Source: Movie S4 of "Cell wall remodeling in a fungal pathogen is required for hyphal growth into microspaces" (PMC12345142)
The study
The authors grow the plant-pathogenic fungus Fusarium oxysporum in a PDMS microfluidic device with very narrow channels and compare the wild type with isogenic gene deletion mutants, to ask which signalling pathways matter for growth in confined spaces.

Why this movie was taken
It shows the mutant lacking Mpk1, the MAP kinase of the cell wall integrity pathway (label "mpk1D" means mpk1Δ). Microconidia were trapped in front of channels about 1.4 µm wide; wild-type hyphae average about 4.3 µm. Potato dextrose broth was pumped through at 25°C. Images are greyscale transmitted light with a 20× objective; there is no fluorescent marker. Several parallel channels are in view, with wider spaces before (left) and after (right) each. One frame every 20 min; clock in h:min; scale bar 20 µm. The legend gives totals of "27 and 30 h", so the file probably joins two recordings, with the clock restarting and the field changing; where they join is not stated.

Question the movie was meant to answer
How do hyphae lacking Mpk1 grow and look before, inside and after the narrow channels?

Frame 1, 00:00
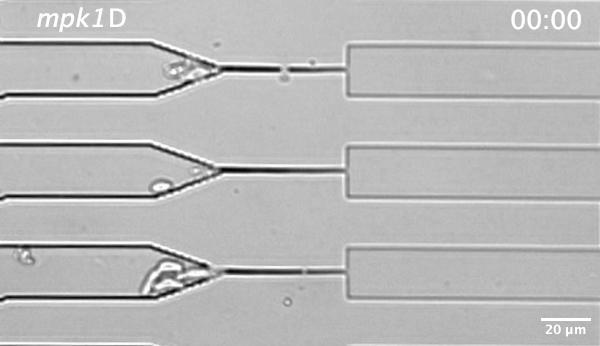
Fusarium oxysporum normally spreads by hyphae, walled tubes that extend only at their tips. Turgor pushes the tip forward while vesicles, organised by a Spitzenkörper, deliver membrane and wall-building enzymes to it. The wall there must yield enough to grow but not burst. In fungi generally, wall stress is sensed at the membrane and relayed through Rho1 and protein kinase C to a MAP kinase cascade ending in Mpk1, which drives wall reinforcement. These cells lack Mpk1. The channels, about 1.4 µm wide and 50 µm long, would force a hypha to about a third of its usual wild-type width, so the experiment asks whether a tip without this kinase can slim down, keep its polarity through the confinement and recover its form at the exit.

At present the fungus is at or near the start of germination. A single oval microconidium lies in the middle funnel with no visible germ tube, while small groups are lodged at the funnel tips above and below. The curved, elongated cells in the lower group could be young germlings or just conidia packed together; one frame cannot separate these. No hypha is recognisable inside the channels, and the exit spaces are empty, so any growth there later must have come through the constriction.

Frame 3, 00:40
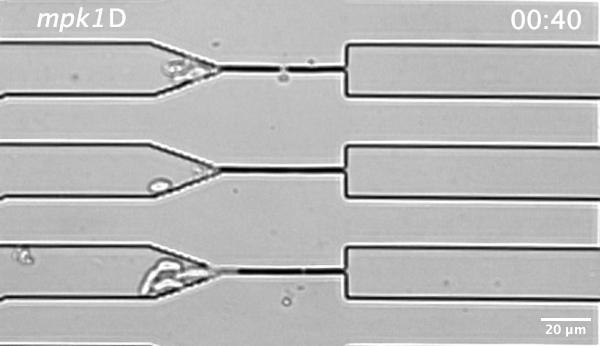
One cell in the lower group has probably begun to push a hypha into its channel. The first 5-6 µm of that channel has lost the dark contrast of an empty channel, as expected if a cell now fills it. The focus shifts over this interval, but it darkened the rest of this channel and left the mouths of the other two dark, so focus alone does not explain the change. This favours reading the elongated lower cells as germlings rather than packed conidia.

If so, a tip without Mpk1 can at least start to narrow and enter, with turgor and wall delivery presumably still concentrated at its apex. Most of the advance seems to come in the last 20 minutes, although the soft focus at 00:20 makes that timing uncertain.

In the upper group, one cell lengthens by about 2-3 µm along the funnel wall, away from its channel, so a germ tube is probably starting there too. The single conidium in the middle funnel still shows no germ tube or clear swelling. The exit spaces remain empty, so passage and recovery are untested.

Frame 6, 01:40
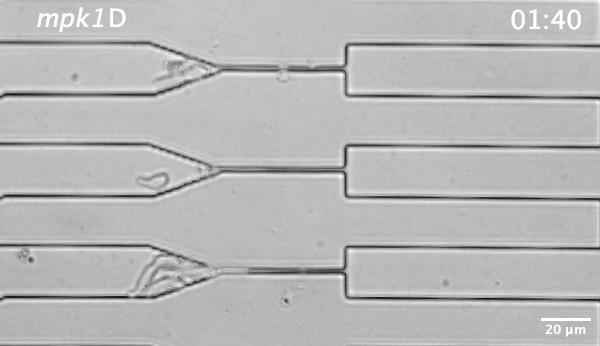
The middle conidium has germinated, breaking symmetry to form a growth pole. It begins to taper by about 01:00 and by 01:40 bears a short germ tube, having lengthened by about 4 µm. So establishing polarity does not require Mpk1. The tube points away from the channel, presumably because the spore's own polarity landmark, rather than the constriction, chose the site.

In the lower channel, the pale filled segment has advanced steadily by another 4 µm or so over the hour, strengthening the case for a growing hypha inside. The confined tip is therefore still extending, though slowly. Whether confinement, the missing kinase or simply its youth limits it cannot be told here. Its neighbours are also lengthening backward along the funnel, confirming that they are germlings, and the projection in the upper group keeps extending away from its channel, confirming a germ tube there.

The paler upper and middle channels at 01:40 reflect a focus change, not entry. No hypha has reached an exit.

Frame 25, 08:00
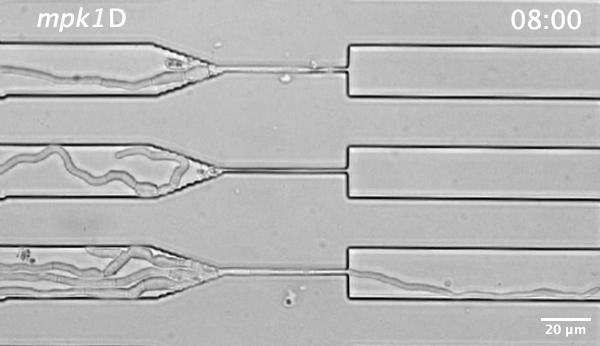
The hypha in the lower channel has passed through the whole constriction, so a tip lacking Mpk1 can keep its polarity, and apparently an intact wall, while squeezed. It crept at 5-7 µm/h until 04:40, when unconfined neighbours were advancing about 12-18 µm/h. It then covered the last 18 µm or so of the channel in about an hour and began to emerge by 05:40, so it sped up before it was released. Outside, it went faster still, covering nearly 40 µm in the hour after 06:00 and more the next. A germling growing into a larger mycelium, with more turgor, cytoplasm and vesicles behind the tip, probably explains much of this; release may add to it. The tube re-widens without obvious swelling or bursting but looks thinner than the pre-channel hyphae.

A second hypha now fills most of the upper channel. It also accelerates inside, reaching about 25 µm/h after 07:20. The middle conidium put out a second tube from its opposite pole by about 04:20. That tube met the funnel wall and turned back, so entry is not guaranteed: its tip was deflected rather than guided into the channel. Cross-walls now divide the older hyphae.

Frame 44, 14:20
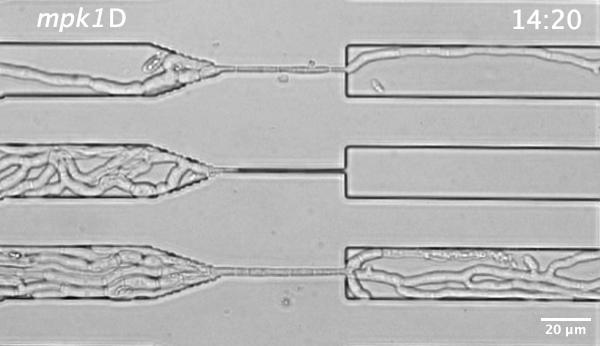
The mutant is moving from exploration to colonization, but one new branch bursts. The upper hypha emerged by 09:00 as a tube and then ran along the wall at about 30 µm/h, so squeezing need not prevent recovery without Mpk1. The lower exit hypha thickened from roughly 3 to 4 µm, so its earlier thinness was largely temporary. Transverse lines inside the occupied channels are probably septa.

In the lower exit, side bumps at 10:20 become branches by 10:40, showing that cells behind the tip can set up new growth poles. The branch along the wall slows from about 20 to 12 µm/h and its outline turns lumpy between 11:40 and 13:20. At 13:40 its tip is gone: granular material fills its path and spills beyond the former tip. The first 14 µm or so survives, ending abruptly at a straight line that is probably a sealed septum. Turgor probably tore a poorly reinforced wall, and this happened on an unconfined branch well outside the channel.

In the middle funnel, the turned-back tube kept growing away from the channel, and branching then packed the space. The first 6-8 µm of its channel has turned pale, so a hypha, probably a branch, is likely entering.

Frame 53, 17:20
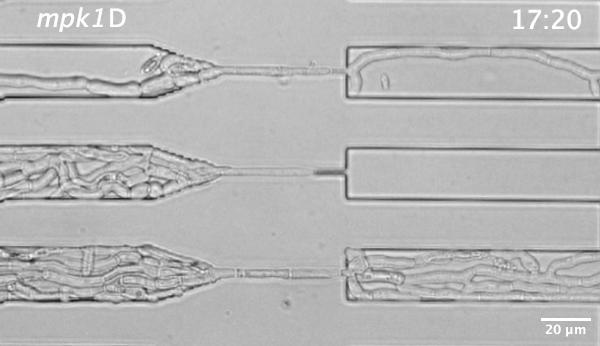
The middle hypha has clearly entered its channel, confirming the suspected entry, but its confined tip is now losing speed. The filled segment grew by about 30 µm, at about 16 µm/h until 16:00 and then only 2-3 µm/h, stopping some 13 µm short of the exit. The early rate shows that squeezing alone need not hold a mutant tip to the 5-7 µm/h of the first young germling. The late slowdown could reflect weaker vesicle or turgor supply through a long narrow tube, or disturbed polarity; no swelling shows at the tip.

Behind it, branching continues to pack the funnel. The upper exit hypha now branches near the mouth and farther along, extending recovery to new polarity sites. In the lower funnel, a short transverse hypha has grown across its neighbours; whether it fuses is unclear.

In the lower exit, the stump of the burst branch is growing again. Its end moves from about 14 to 28 µm from the mouth, mostly after 16:00, while its base swells into the corner beside the mouth. The cell behind the septum therefore survived and can re-extend along the remains of its lost tip. In the lower channel, the hypha's outline fades near the exit, either from shifted focus or local loss of contents.

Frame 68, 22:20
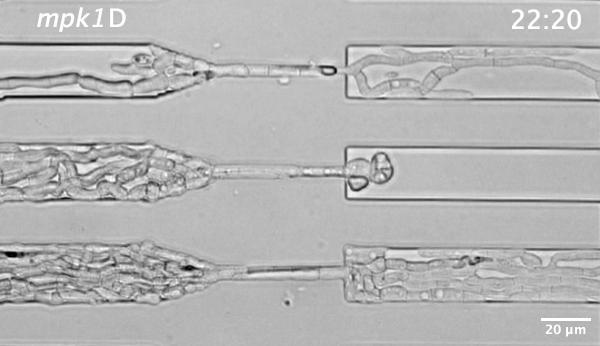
The middle hypha loses its tubular form on leaving confinement. Its tip picked up from 2-3 to about 5 µm/h after 17:20 and reached the exit at 19:00. By 19:20 it had ballooned into a bulb about 10 µm across, protruding 8 µm. The bulb then gained only about 2 µm/h until 21:00. At 21:20 a second swollen cell and a smaller lobe appear behind it and shift it outward by about 5 µm, making a cluster about 18-19 µm long by 22:20. So part of the advance is displacement, not growth of the end cell. Without Mpk1, the wall may yield too evenly to turgor once the channel no longer supports it; lines inside the cluster could be septa or vacuole boundaries. Recovery after squeezing is therefore possible but unreliable.

The channels are also being entered again. A rounded end lies about 30 µm inside the middle channel at 21:40, and another, dark-rimmed, sits near the exit of the upper channel at 22:20. Behind them the channels look about 5 µm wide, against 2-3 µm when first filled, so later hyphae probably press in beside or behind the first and stretch the PDMS.

The upper exit still makes tubular branches, two of which meet to close a loop, though fusion is unproven; in this species fusion depends on Mpk1 signalling (PMC9781702). Compact cells crowd the lower exit's mouth.

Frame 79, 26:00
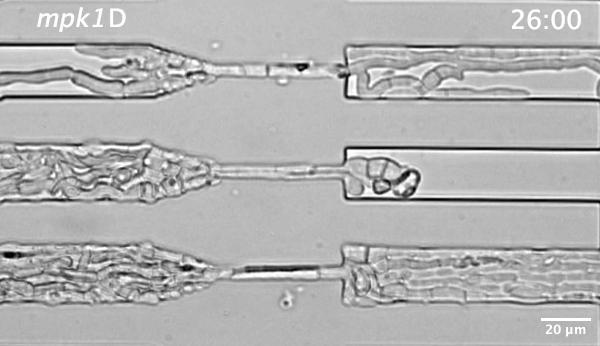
The swollen outgrowth from the middle channel is being pushed forward from behind, not led by a growing apex. The end cell and the lower lobe move outward together while neither enlarges much. The cell between them and the mouth lengthens and shows a cross-line, probably a septum, by 25:20. Advance is below 2 µm/h until then, followed by about 6 µm by 26:00. At that time a second hypha, traced beside the first along the widened channel, emerges as a separate pale bulb. Growth and turgor of these cells probably supply the force; the dark-rimmed end cell may be vacuolated or failing.

The dark-rimmed tip in the upper channel creeps the last few micrometres to the exit over the same interval and starts to spread the mouth, so late hyphae advance through occupied channels there too.

Normal polarity persists elsewhere: a branch on the upper exit's wall extends at about 6-7 µm/h, and a hypha some 30 µm long now lines the upper funnel. The looping branch shows a free blunt end, but this lies away from where the two branches met, so it does not decide whether they fused.

In the lower channel, the dark stripe keeps its length of about 29 µm and darkens. It could be an emptied cell, gas, or a gap left beside a hypha as the wall stretches.

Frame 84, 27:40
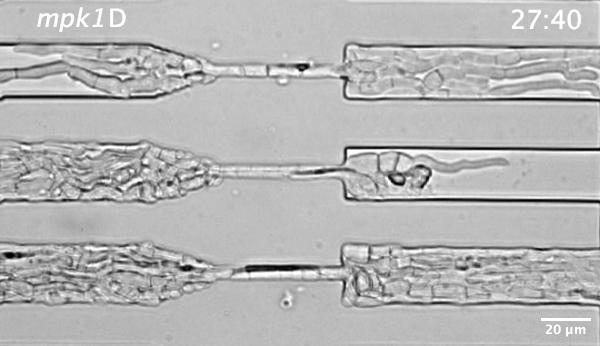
The middle outgrowth has recovered polarized growth, about seven hours after emerging as a bulb. By 26:20 a narrow tube bulges past the dark-rimmed end cell, apparently from the upper swollen cell behind it. It then extends at about 25 µm/h, reaching roughly 38 µm long and 2.5-3 µm wide by 27:40. The steady speed and even width suggest that vesicle delivery and wall loosening are again focused at one apex. So swelling without Mpk1 can be followed by renewed polarity, at least from a neighbouring cell.

The end cell did not make the tube. It stays dark-rimmed and blurs beneath by 27:40, perhaps lysing. Below it, the second hypha's bulb enlarges to about 12 µm and makes no tube, so the two hyphae that shared this channel differ. A dark line between them in the channel could be gas or a gap where the stretched wall has pulled away.

In the upper exit, the wall branch accelerates to 25-35 µm/h. Cells from the late hypha in that channel push through the mouth by 26:40 and spread its edges, probably by turgor against the PDMS. Hyphae largely close the gaps near the mouth; whether the looped branches fused remains unresolved.

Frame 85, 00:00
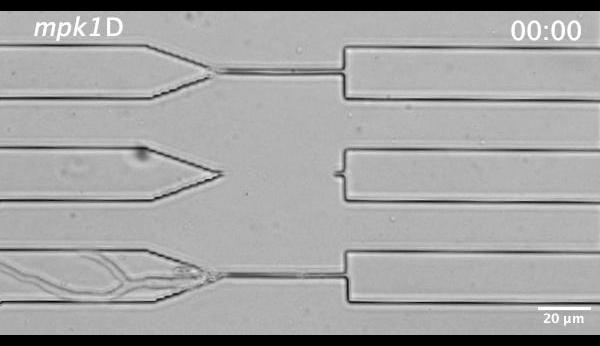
The mutant has not cleared its channels. A second recording begins here in a new field, so no growth or loss can be read across this join, and whether the bulb-derived tube in the first field kept growing stays open.

Here the fungus is already past germination. In the lower funnel, a smooth, even tube roughly 3.5-4 µm wide forks into two arms that open away from the channel, while small oval cells, probably conidia, are lodged at the funnel tip. Since branches usually angle toward the growing end, this hypha probably arose near the tip and grew outward, as the first field's middle germ tube did. Its form shows that unconfined cells lacking Mpk1 can polarize and branch normally.

At most a small cell sits at the upper channel's entrance. No hypha is recognisable inside either complete channel, and the exits are empty. The middle channel is interrupted, so it offers no route through. This second trial can test whether swelling after confinement recurs, but its clock starts at a later growth stage.

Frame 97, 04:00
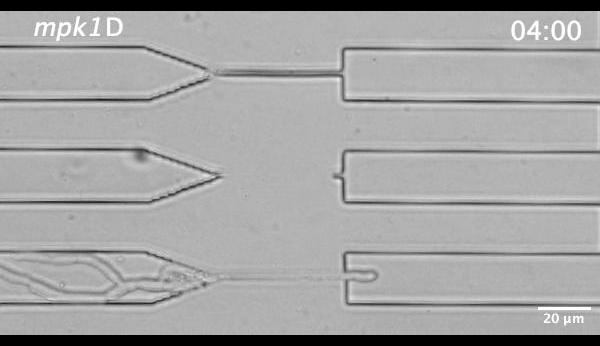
A hypha in the second field crosses its channel quickly, then nearly stalls once released. It probably arose from the crowded cells at the lower funnel's tip, though its parent cannot be resolved. Its channel shows no clear filling until 02:00. By 02:40 the hypha occupies almost 30 µm, and by 03:20 it protrudes about 10 µm beyond the exit. That is at least 40 µm/h through the constriction, so a tip lacking Mpk1 can stay strongly polarized while squeezed.

It then gains only about 2 µm by 04:00, and its apex looks blunt and slightly broader than the stretch at the mouth, at about 4 µm. Vesicle delivery may be spreading over a wider dome once the channel stops supporting the wall, a milder version of the earlier bulb. A temporary pause would look the same, and in the authors' wild-type movie one tip also took more than an hour to grow its first 10 µm outside. The pause alone is therefore not a mark of the missing kinase.

In the funnel, cells send tubes backward along the walls. The upper channel remains unoccupied.

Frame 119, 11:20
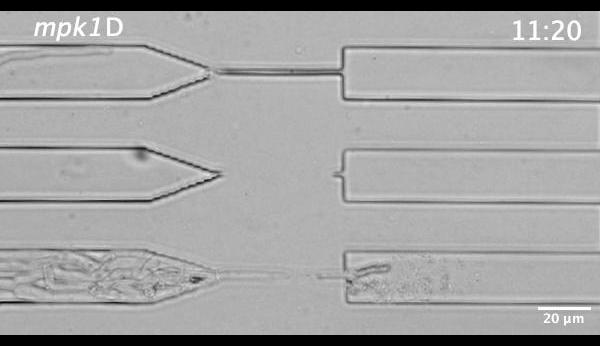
The hypha that had stalled outside the lower channel bursts, showing that a tip without Mpk1 can fail after surviving the squeeze. It gains only about 5 µm by 05:20, staying broad and blunt, then another 4-5 µm by 05:40. At 06:00 granular material is spread up to about 50 µm into the exit, and the channel behind has regained empty-channel contrast, as expected if cytoplasm was expelled. The tube's outer end keeps its outline while debris is densest beside its base, so the wall may have torn near the mouth rather than at the apex. Turgor probably ruptured a poorly reinforced wall once PDMS support ended.

The colony behind survives: branches and cross-walls fill the funnel. In ascomycetes, Woronin bodies plug septal pores after such injury (PMC5745230), probably limiting losses here. From 08:20 a sharp pale front re-enters the channel at about 15 µm/h, reaching 38 µm by 10:20 while the unoccupied upper channel stays dark. A replacement hypha has therefore almost certainly taken the same path; it then stops, about 12 µm short of the exit. Another hypha has grown into the upper funnel from upstream.

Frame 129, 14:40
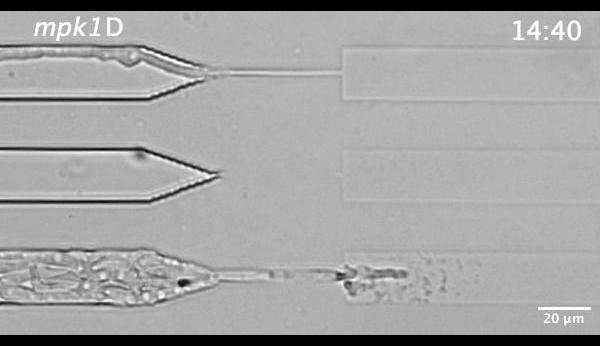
The hypha in the upper funnel pauses at the shoulder, swells into a knob, then regains polarity and heads for the channel. Its tip covers about 10 µm by 12:00 and gains little by 12:20. By 13:00 a tube leaves the roughly 6 µm knob along the sloping wall, reaching the entrance by about 14:00. The wall bend probably disrupted the focus of vesicle delivery, so swelling and delayed repolarization in this mutant need not follow squeezing. By 14:40 the tube has probably just entered, although the focus shift that faded the exits also pales an empty channel.

In the lower channel, the replacement hypha's front stays near 39 µm until 12:20. At 12:40 and 13:00 its end appears as a dark-rimmed, round-nosed compartment some 8 µm long. By 13:20 that compartment is gone, dark empty-channel contrast lies ahead of a tapered front, and dark material at the mouth and the old remnant beyond have been moved outward about 6 µm. The end compartment may have burst inside the channel, or been driven out by pressure from behind. The cells behind it carry on, closing to within about 4 µm of the exit by 14:40. The colony behind remains densely packed.

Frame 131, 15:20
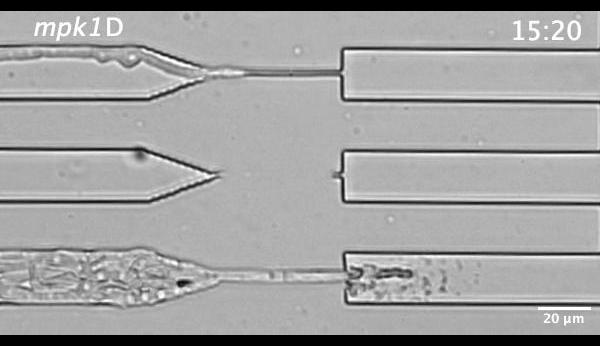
The upper hypha has entered its channel, settling the doubt left at 14:40. With focus restored, its pale segment ends abruptly about 12 µm inside and the rest keeps the dark contrast of an empty channel. Most of the visible gain, about 5 µm, comes in the last 20 minutes, roughly 15 µm/h, although softer focus blurs the earlier tip position. A tip that had to rebuild its polarity after swelling at the shoulder can therefore still narrow and extend. The knob persists behind it, so it probably still passes cytoplasm and turgor forward.

The lower channel is now pale along its whole length, beside the upper channel's dark empty part. The replacement hypha has closed the last few micrometres and fills the burst one's path, and the two transverse lines within could be septa. This stretch also looks nearly 5 µm wide, well above the 2-3 µm of the first hypha, so its turgor is probably stretching the channel. Debris at the mouth and the remnant beyond shift outward about 2-3 µm without lengthening, as expected if this hypha pushes them, though a living tip in the exit is not yet distinguishable.

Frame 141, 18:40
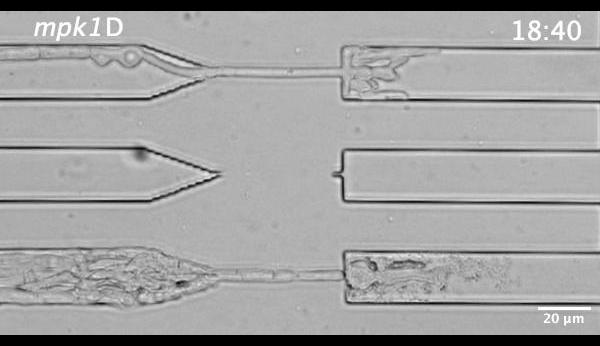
The second hypha to leave the lower channel swells, repolarizes and then bursts, so regaining polarity does not guarantee a wall strong enough to survive without Mpk1. A bulb, 10 µm across at 15:40 and 12 µm at 16:00, shoves the old remnant outward, confirming re-entry. A blunt tube about 5 µm wide leaves it by 16:20 and extends at about 25 µm/h, reaching 36 µm from the mouth by 17:00. At 17:20 its apex is broad and split into two points, as if focus on one pole was failing. By 17:40 granular material reaches nearly 70 µm out, as expected if turgor expelled cytoplasm through a weak wall. The distal channel collapses from nearly 5 to about 2 µm wide, so turgor had been holding the PDMS open. The proximal part stays wide and pale, probably sealed by a plugged septum. Another hypha crosses the emptied stretch at about 20 µm/h, re-widening it, and is near the exit by 18:20.

The upper hypha crosses at about 25-30 µm/h and emerges by 16:40 as one blunt stub. By 17:00 rounded lobes flank it, suggesting competing growth poles. One lobe looks ragged at 18:00, so a small local rupture is possible, but a tube extends there by 18:20. The others lengthen into branches, the wall-hugging one at over 20 µm/h.

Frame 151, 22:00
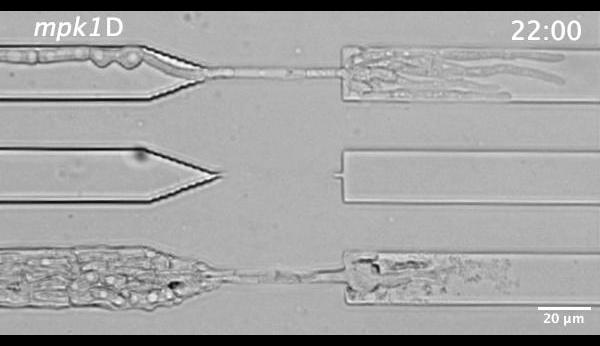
The upper exit hypha has turned its competing lobes into at least three stable growing tips, so one hypha lacking Mpk1 can squeeze through, emerge swollen and still found a new colony. The leading branches creep at about 5-8 µm/h until 19:40, then tubes roughly 3-4 µm wide accelerate to 20-30 µm/h, two reaching about 83 µm from the mouth. After 21:00 the wall-side tips slow to about 5-10 µm/h while the central one holds near 20. They may be competing for the turgor, vesicles and cytoplasm supplied through one channel. No branch bursts.

The lower exit is recolonized a third time. The hypha that refilled the channel reaches into the exit by about 19:20 as a rounded tip and by 20:40 swells to fill the burst bulb's old outline at the mouth. By 22:00 the wall of the old tube beyond it looks freshly outlined to about 25 µm, so growth may already have begun inside that empty wall, though its tip is not resolved. The old remnants move only 1-2 µm.

Behind it, the packed cells round up and the funnel outline bulges by a few micrometres, probably because their combined turgor deforms the elastic PDMS.

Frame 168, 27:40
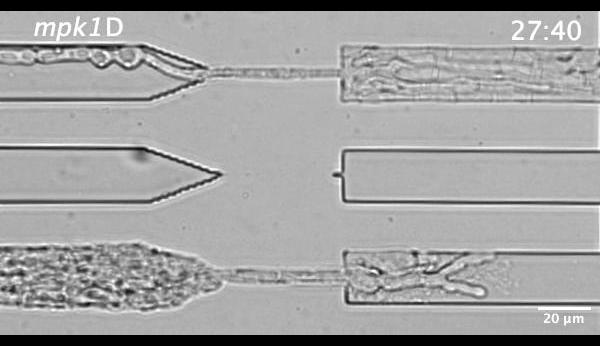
The third outgrowth from the lower channel has repolarized and forked without bursting, so earlier ruptures do not doom every replacement hypha. By 24:00 a tube reaches about 35 µm from the mouth, and by 24:40 it splits into two arms. The split lies about 40 µm out, where the burst hypha's apex had itself divided into two points, and the tube fills the same outline. So it probably grows inside the empty wall, which guides it until the wall ends. The arms creep at only about 4-6 µm/h, the wall-side arm nearly stalling for a time while the other reaches 53 µm with a rounded, slightly broad apex. Slow, blunt growth probably reflects divided supply and weak apical focusing. Beside it, a broad swollen lobe that began in the corner by the mouth stops near 26 µm after 25:40.

The upper colony sends its leading tips out of view by 25:40 and fills the exit, and cross-walls now divide its hyphae. Septa would limit losses if one cell failed. Its feeder cells in the funnel show rounded contents at 27:40, possibly vacuolation, although focus exaggerates this. The packed lower funnel still bulges, consistent with sustained turgor.

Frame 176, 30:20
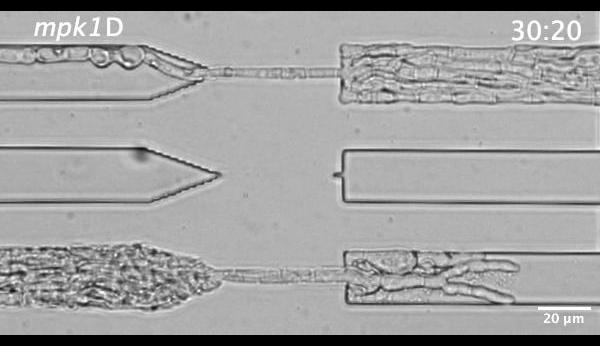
The forked hypha beyond the lower channel shows that its slow tips can resume growth, though only briefly. Both arms restart after about 28:00 and gain roughly 8-10 µm by 29:00. They reach about 65 µm from the mouth, then add no more than 2-3 µm by 30:20. The near-simultaneous pause suggests a shared limit, probably turgor, vesicles or cytoplasm delivered through one narrow feeder, although loss of apical focus in each tip could look alike. Both arms remain tubes about 4 µm wide with blunt ends, and neither bursts, so the wall-side stall noted earlier was temporary rather than a sign of failure.

Behind them, compartments along the wall stay wide and rounded, so tubular growth and swelling coexist in one colony.

The upper colony now packs its exit with septate hyphae, and the outline there becomes wavy, probably as their combined turgor presses on the PDMS. The upper feeder cells keep rounded contents in better focus, supporting vacuolation. They have not visibly failed.

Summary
Hyphae extend as turgor pushes a tip where vesicles deliver wall material. Without Mpk1, that tip can form, narrow and cross the channels, but its shape and integrity often falter outside.

In the first recording, a conidium germinated by 01:40. The lower hypha emerged by 05:40 and the upper by 09:00, both as tubes that widened and branched; one branch of the lower hypha burst at 13:40 and regrew from its stump. The middle hypha emerged at 19:20 as a bulb, and a tube left that cluster only at about 26:20. Later hyphae pressed through occupied channels; one emerged at 26:00 as a second bulb.

In the second recording, the lower hypha was out by 03:20, slowed, and burst by 06:00. A replacement entered from 08:20, swelled outside at 15:40, made a tube and burst by 17:40. A third emerged about 19:20, filled the old bulb's outline, then made a tube that forked by 24:40 and survived to 30:20 with slow, intermittent growth. The upper hypha emerged at 16:40 as a blunt stub that gained lobes, which became branches and filled the exit. Branching packed three of the four funnels that fed a crossing.

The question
Largely answered for form, not for cause. Before the channels, hyphae are mostly smooth, branched tubes (second 00:00), although one swelled at the funnel shoulder (knob at 15:20). Inside, they keep extending, at anything from a near-stall to over 40 µm/h (14:20 and 15:20 show partly and fully occupied channels), and later the channels widen. Afterward, two of eight distinguishable exits began as near-normal tubes, while six were blunt, swollen or lobed. Two of those burst (debris at 15:20), three led to lasting tubes (one forked at 30:20), and one was still a bulb when its recording ended. Mpk1 is therefore dispensable for passage. In the authors' wild-type movie, all three exits were tubes and none burst in about 22 h, although one was blunt and slow at first. That fits a role for Mpk1 in keeping shape and wall strength after release, but the numbers are small and a burst also struck a branch well outside the channel.

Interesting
First, turgor apparently stretches the channels. In the mutant they widen from 2-3 to about 5 µm as hyphae press in. At the 17:40 burst the distal lower channel collapsed from nearly 5 to about 2 µm, then widened again as a new hypha filled it. Wild-type channels stay near 3 µm with one file of cells. Confidence is fairly high that the PDMS yields, lower that Mpk1 loss raises the load, because far more mutant cells crowd the funnels. Stiffer devices, fluorescent medium and equal spore numbers would test it.

Second, the lower channel was reoccupied after both ruptures, and the third tube forked where the burst apex had split, so an empty wall probably guides a later hypha. Septal plugging, known in ascomycetes (PMC5745230), probably protects the colony. I am confident of reoccupation, moderately of guidance. Cytoplasmic GFP with a wall stain and a Woronin-body marker would test both.

Third, a tip swelled at the funnel shoulder, before any squeeze, then repolarized by about 13:00. Wall contact may disturb apical vesicle focus as release does. Confidence is low, from one case. FM4-64 and wall-synthesis markers in wild type, mutant and complemented strains meeting angled walls, with and without osmotic support, would separate polarity loss from wall weakness. Lowering turgor is a sensible test because deleting Hog1 partly rescues the matching mutant of Fusarium graminearum (PMC6538775).

